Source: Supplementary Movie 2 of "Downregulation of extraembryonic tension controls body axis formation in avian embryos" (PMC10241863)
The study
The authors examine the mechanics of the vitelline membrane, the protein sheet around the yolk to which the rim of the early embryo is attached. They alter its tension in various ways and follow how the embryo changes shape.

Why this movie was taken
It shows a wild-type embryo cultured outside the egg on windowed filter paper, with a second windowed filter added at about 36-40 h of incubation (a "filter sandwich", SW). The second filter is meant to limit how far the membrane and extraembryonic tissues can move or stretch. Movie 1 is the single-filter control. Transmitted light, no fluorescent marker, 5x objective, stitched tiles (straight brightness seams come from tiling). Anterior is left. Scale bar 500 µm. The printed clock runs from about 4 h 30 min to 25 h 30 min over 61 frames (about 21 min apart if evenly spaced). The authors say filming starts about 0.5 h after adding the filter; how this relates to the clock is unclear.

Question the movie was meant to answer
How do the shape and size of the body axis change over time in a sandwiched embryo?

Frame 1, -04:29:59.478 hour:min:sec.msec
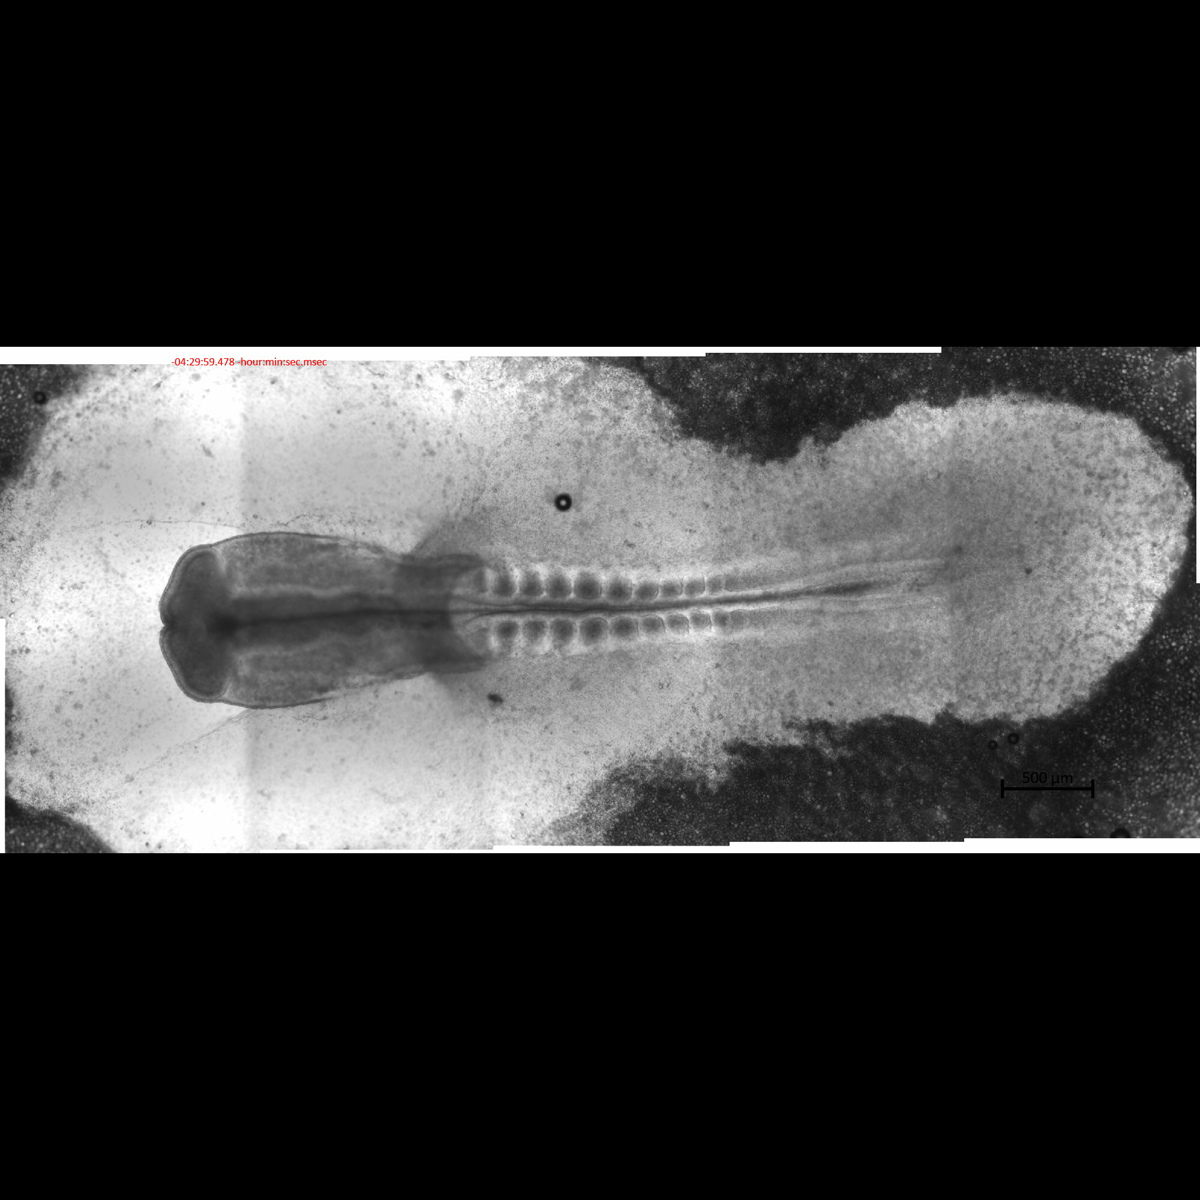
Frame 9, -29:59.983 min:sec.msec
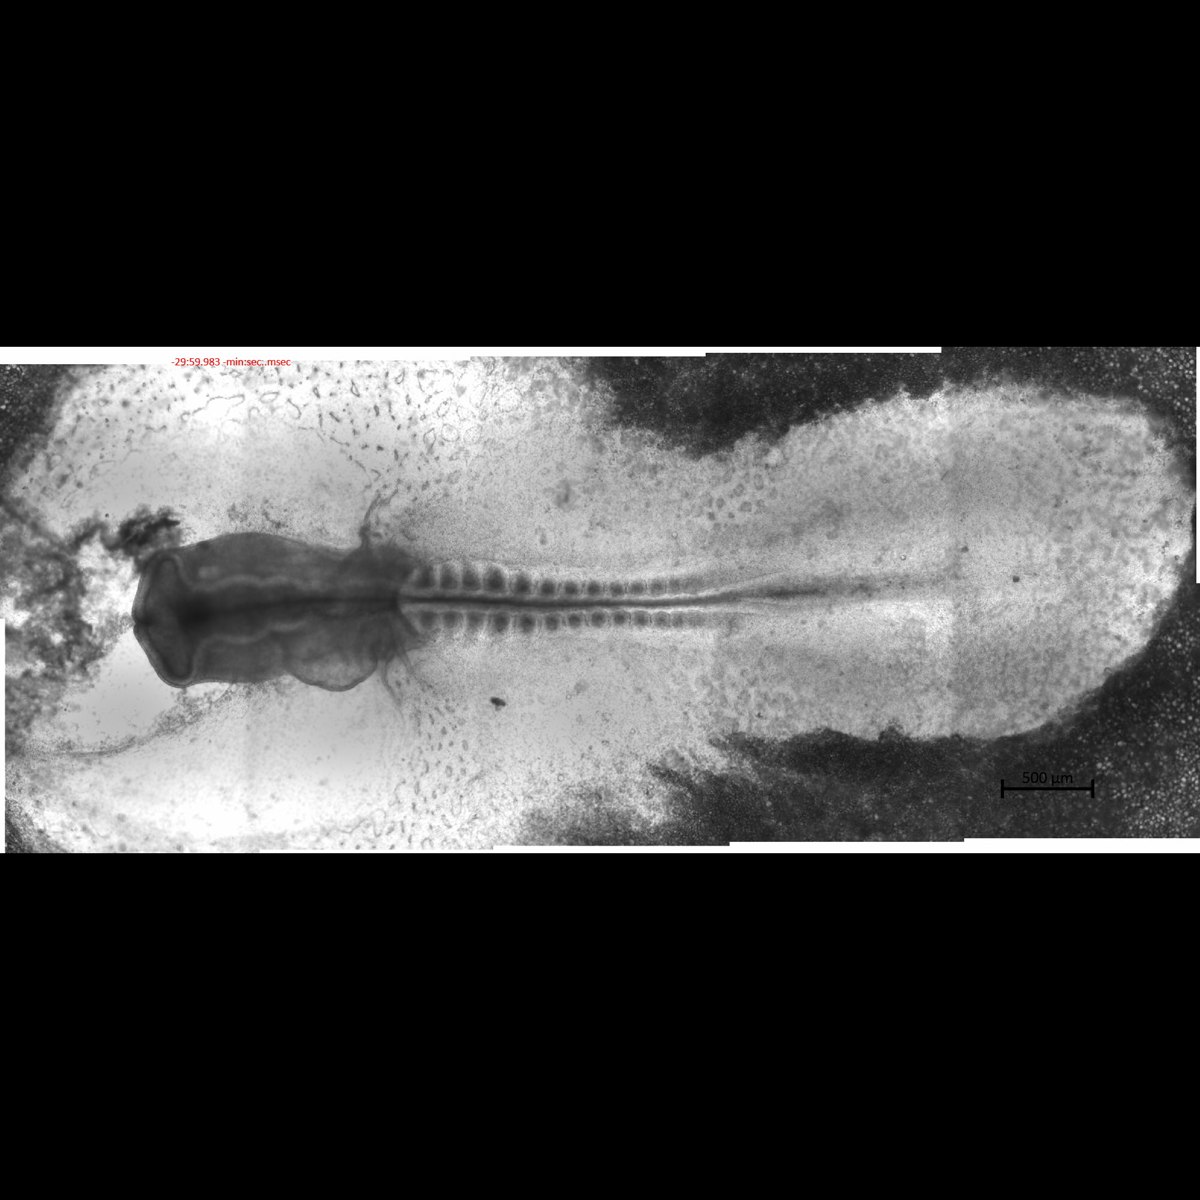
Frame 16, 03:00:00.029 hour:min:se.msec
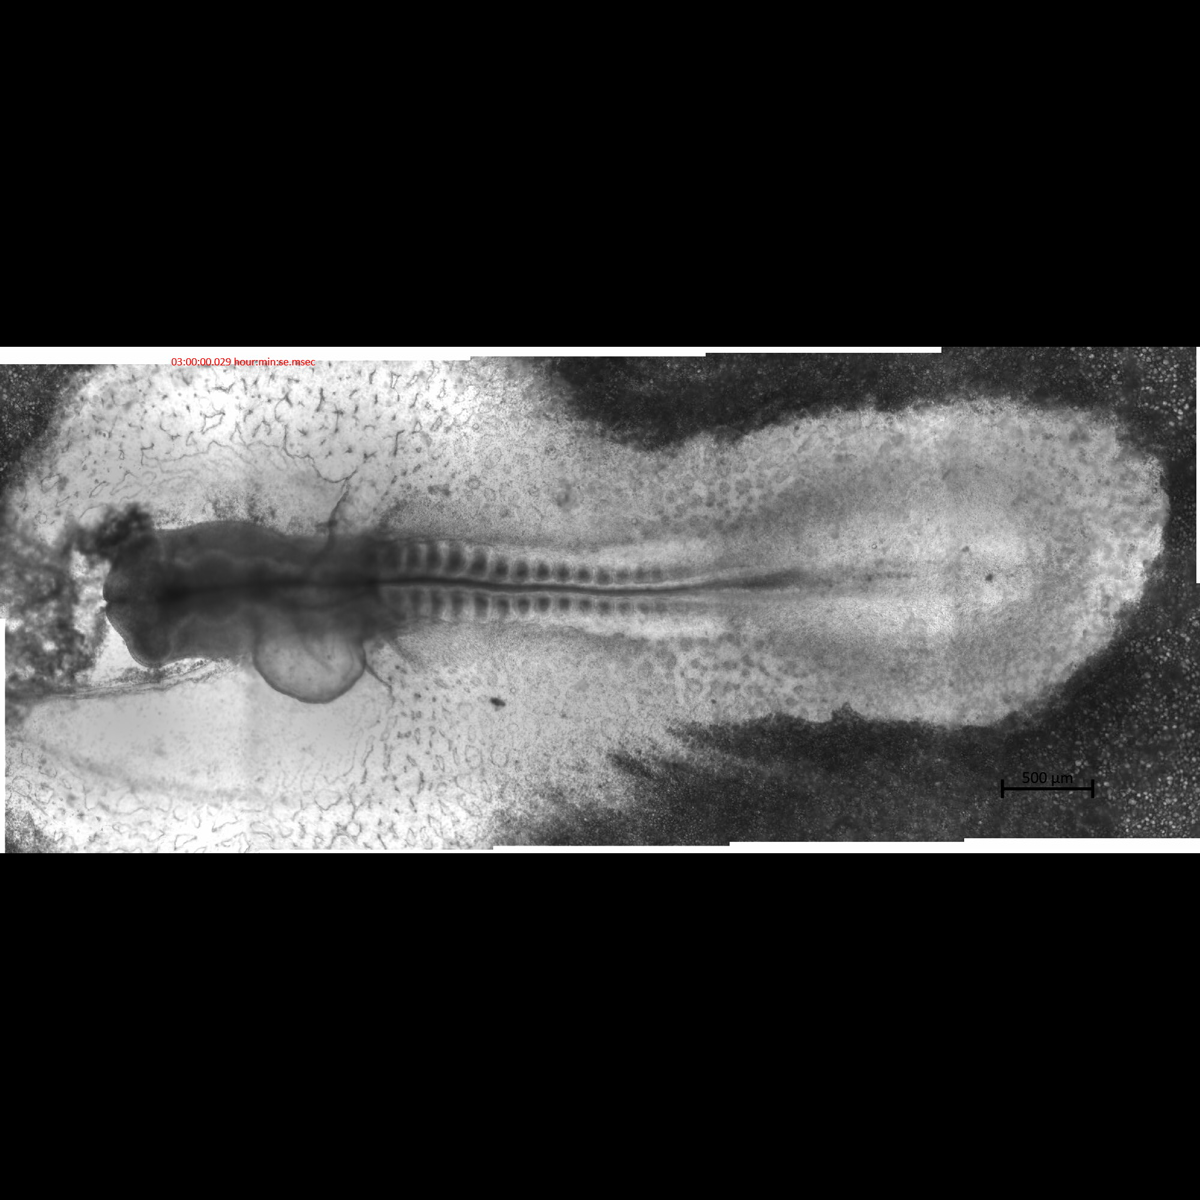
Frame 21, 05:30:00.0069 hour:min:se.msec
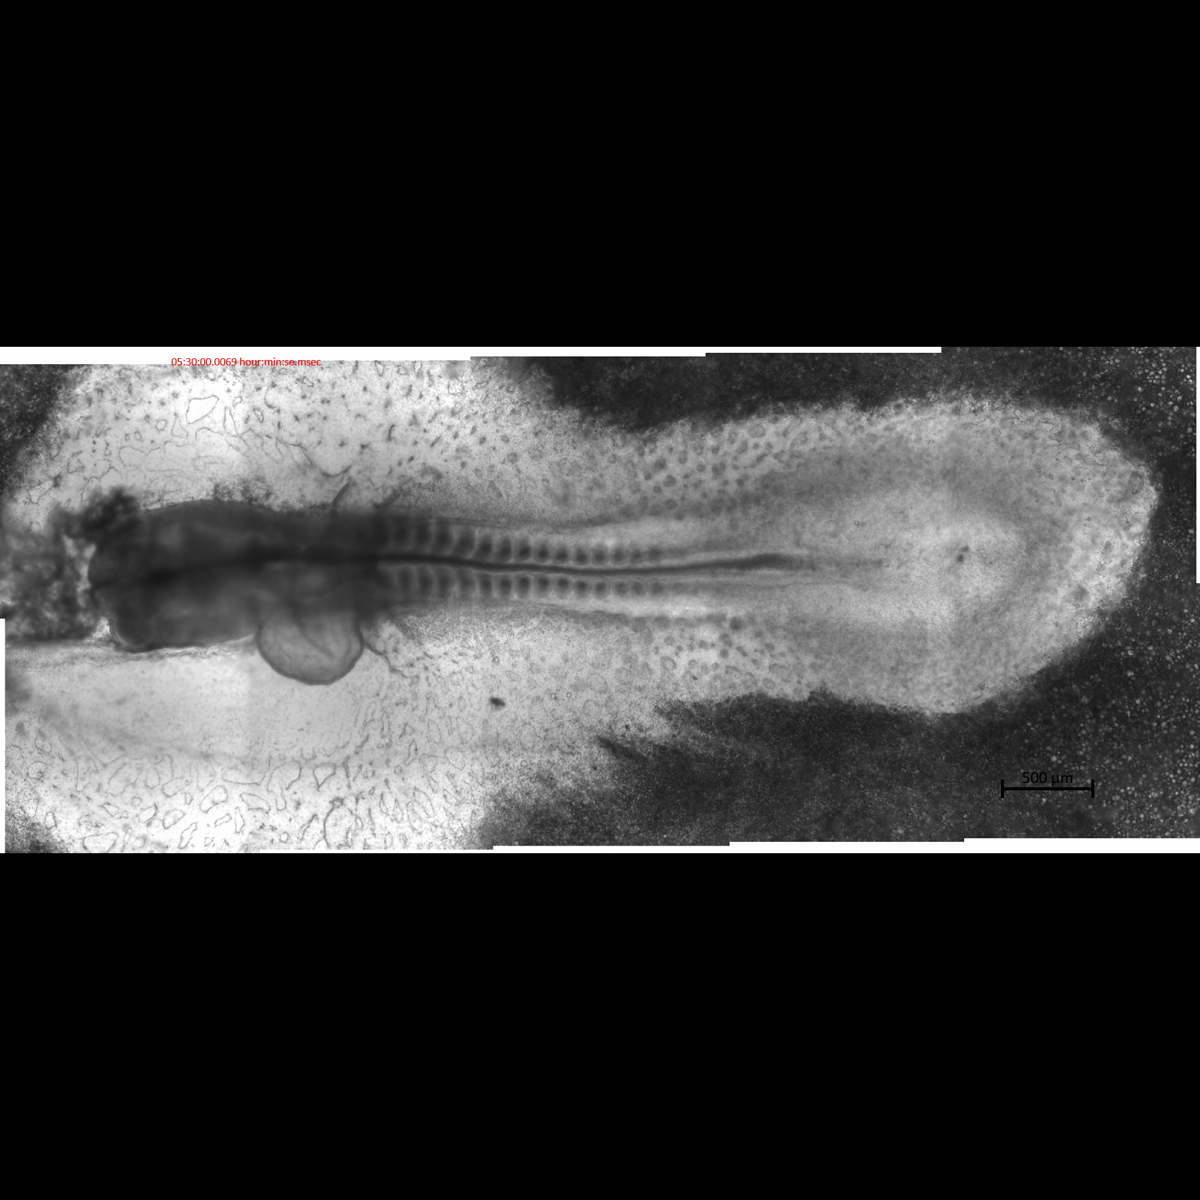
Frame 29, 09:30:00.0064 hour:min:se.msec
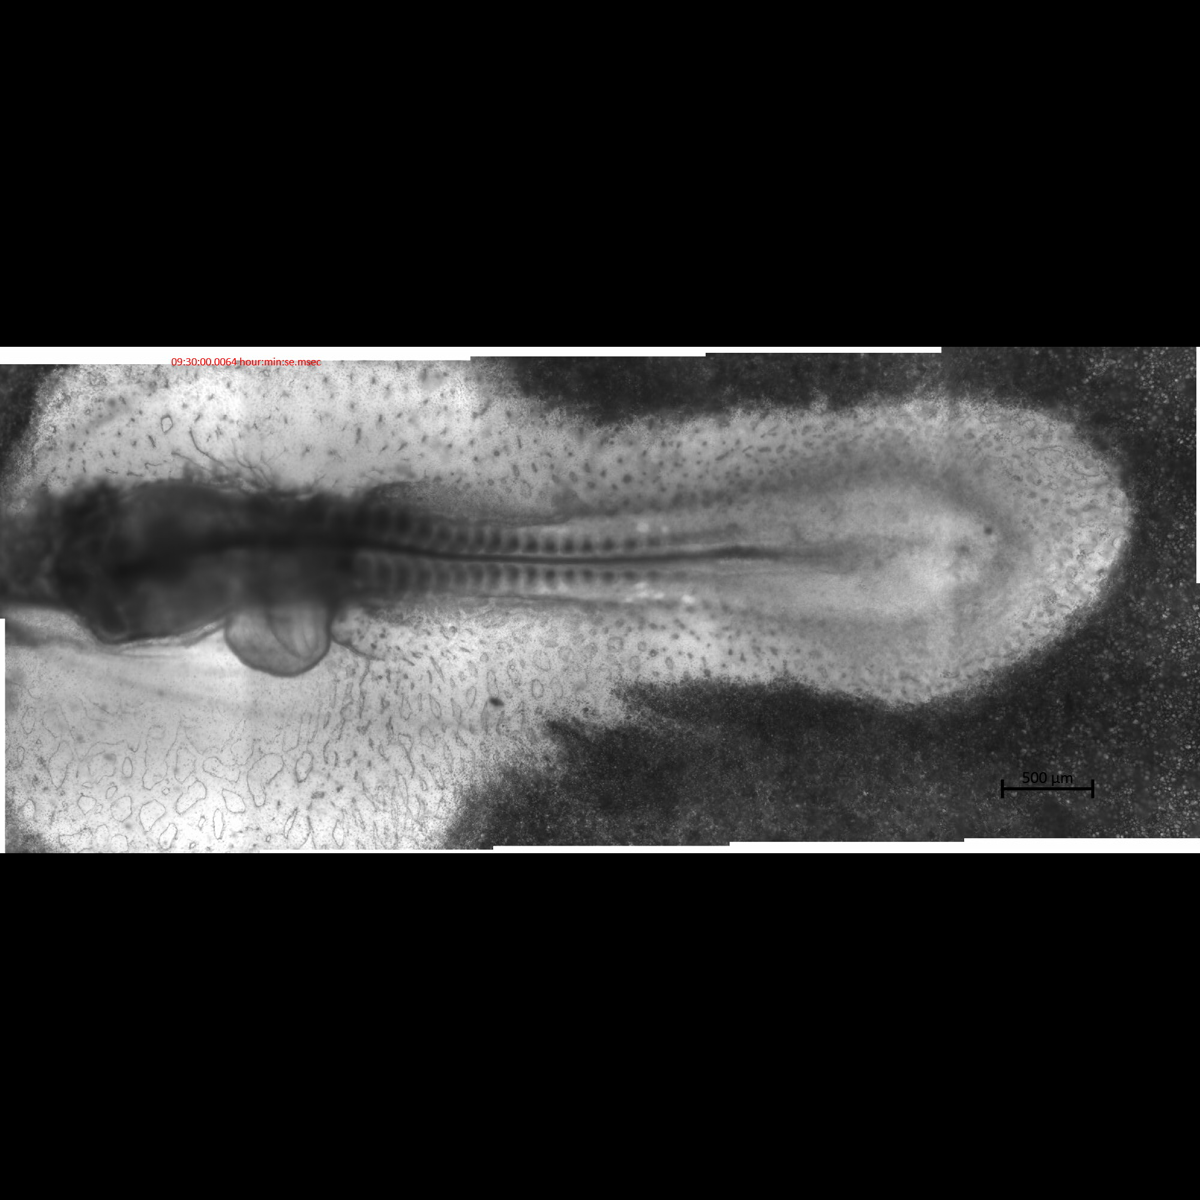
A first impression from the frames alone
The head first recoils tailward, then reverses forward, as material appears ahead of it. The notes report only a net forward head movement. In the close-ups the head tip moves tailward by roughly 0.05 mm between frames 1 and 2, then forward by about 0.1 mm by frame 4. The rear edge of the head region seems to move forward already by frame 2, so the head shortens from both ends. The optic vesicles also thin front to back, and most of the early loss in optic span falls in the same interval. A clear field ahead of the head becomes filled with clumped material at that moment. Inference: the head was held stretched along its length and relaxed within an hour when a tether ahead of it gave way. If so, this is a natural cutting experiment on embryo pre-stress, and part of the early head narrowing is elastic rather than morphogenetic. Bumping or settling of the second filter is the main rival explanation. Distances are rough, read by eye.

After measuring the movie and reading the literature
Chick head briefly pulls back, then moves forward
In one filmed chick embryo the tip of the head slipped about 50 µm tailward, once, just as ragged material appeared in front of it, then moved forward with the whole embryo; a torn sheet ahead of the head may explain the slip, but the culture was still settling and one embryo imaged every half hour cannot prove it.

The first reader saw the head of a sandwiched chick embryo slip tailward and then advance as clumped material appeared ahead of it, and proposed release of stored lengthwise tension. The cause cannot be tested here: there is one event, in one embryo, sampled every 30 min, with no layer identified.

The slip itself is real. The neuropore notch moved 9.4 px (about 52 µm) tailward between frames 1 and 2, then about 21 px (115 µm) forward by frame 4; outline profiles agree. A fixed speck and the somites moved by 1 px or less during the slip. It is the only tailward move above 1 px in 21 tracked intervals.

Other parts of the claim do not hold. The portal did not move forward by frame 2; compression lies in the front of the head, where tissue at x 310-360 moved 3-5 px forward. Optic span fell from 159 to 142 px over frames 1-5, with about a third of the whole loss during the slip. The front-to-back thinning largely rebounded. The tail end also moved 3-4 px tailward.

The material ahead is real: the field darkened in frame 2, with a ragged edge and a loose flap, and by frame 3 a dark bundle lay beside the head. A torn or detached sheet fits, and a lost tether would give a local slip, but coincidence is not excluded.

The forward reversal is more ordinary. Between frames 2 and 3 the trunk moved about 25 px and yolk margins about 18 px forward with the head. Bubbles vanished in that interval, and others during the slip. The single-filter control moved forward about 30-35 px in its first interval. In the other sandwich embryo the head advanced at once, without recoil and with slightly widening eyes. Settling of a freshly mounted culture, added to normal advance, explains the reversal and remains a serious rival for the slip.

The paper shows by needle cuts that sandwiched tissue is under raised tension, and reports posterior ruptures. I found no anterior tear or head recoil in the text, figures and supplements I read. Tearing of sandwiched embryos under imposed stretch (PMC7109633) and short-time elastic return at stage 10 (PMC3212891) are known, so at best this is a new case of a known kind.

I put a tear contributing to the slip at 45%, and elastic release explaining part of this embryo's head narrowing at 15%. A deliberate cut ahead of the head, after settling, imaged every few seconds with one and two filters, would decide.

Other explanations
1. Settling, wetting or bubble loss after mounting explains the slip too. FOR: bubbles vanish in 1->2 and 2->3, filming starts soon after mounting, the control and Movie 3 also jump in their first interval. AGAINST: those jumps are forward; here trunk and speck are still while the tip moves 50 µm. About 33%.
2. Clumped yolk or loose tissue drifted in and pushed the head, with no prior tension. FOR: the bundle moves independently between frames 2 and 3. AGAINST: a bright gap separates the clump from the tip in frame 2. About 12%.
3. Head tilt or focus change foreshortens the tip. FOR: front-to-back length rebounds; the image is one 2D plane. AGAINST: the outline stays sharp, correlation 0.96. About 10%.
4. Stage drift or tile misregistration: rejected (fixed speck still; strain varies within one tile, x 260-410).
5. Normal narrowing explains the gradual optic loss over frames 3-10: likely (inference), but does not explain a tailward tip.

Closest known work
Nearest: PMC10241863 (source, opened): same culture, wounds open wider under the sandwich. Differs: deliberate lateral cuts, no head readout.
PMC7109633 (opened, passages): chick embryos stretched along the axis in filter sandwiches; many cultures torn by excessive tension; natural blastoderm tension cited. Differs: imposed stretch, somite readout.
PMC3212891 (opened, passages): stage-10 embryos displaced along the axis by a probe returned to their original configuration; kPa moduli. Differs: no tear, no pre-stress release.
PMC10259510 (opened, passages): controlled axial forces, on the posterior axis.
PMC13680966, PMC12137940: search results only, not opened.
Left as new: only a single apparent head-tip slip beside unidentified loose material, cause untested.

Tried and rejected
Stage drift and tile shift. Portal moving forward by frame 2. Forward reversal as head-specific rebound: yolk margins and trunk move with it and the control shifts comparably. A repeat of the slip later in the movie: none in the notch over 21 intervals; somites drift only 1-2 px tailward per interval after about interval 50. Trackers not used: upper optic corner in 2->3 (locked onto the dark bundle), background box ahead of the head in 1->2 (decorrelated), posterior flow near zero after frame 2 (may be locked to static shading), the fixed speck after about interval 27 (correlation falls to 0.68), Movie 3 tip after interval 2 and Movie 3 debris point (low correlation). Movie 3 trunk in 1->2 correlates at only 0.63. Control head flow is contaminated by oil droplets, so no head-strain comparison is made. Automated scale-bar reading was unclean in the main movie.

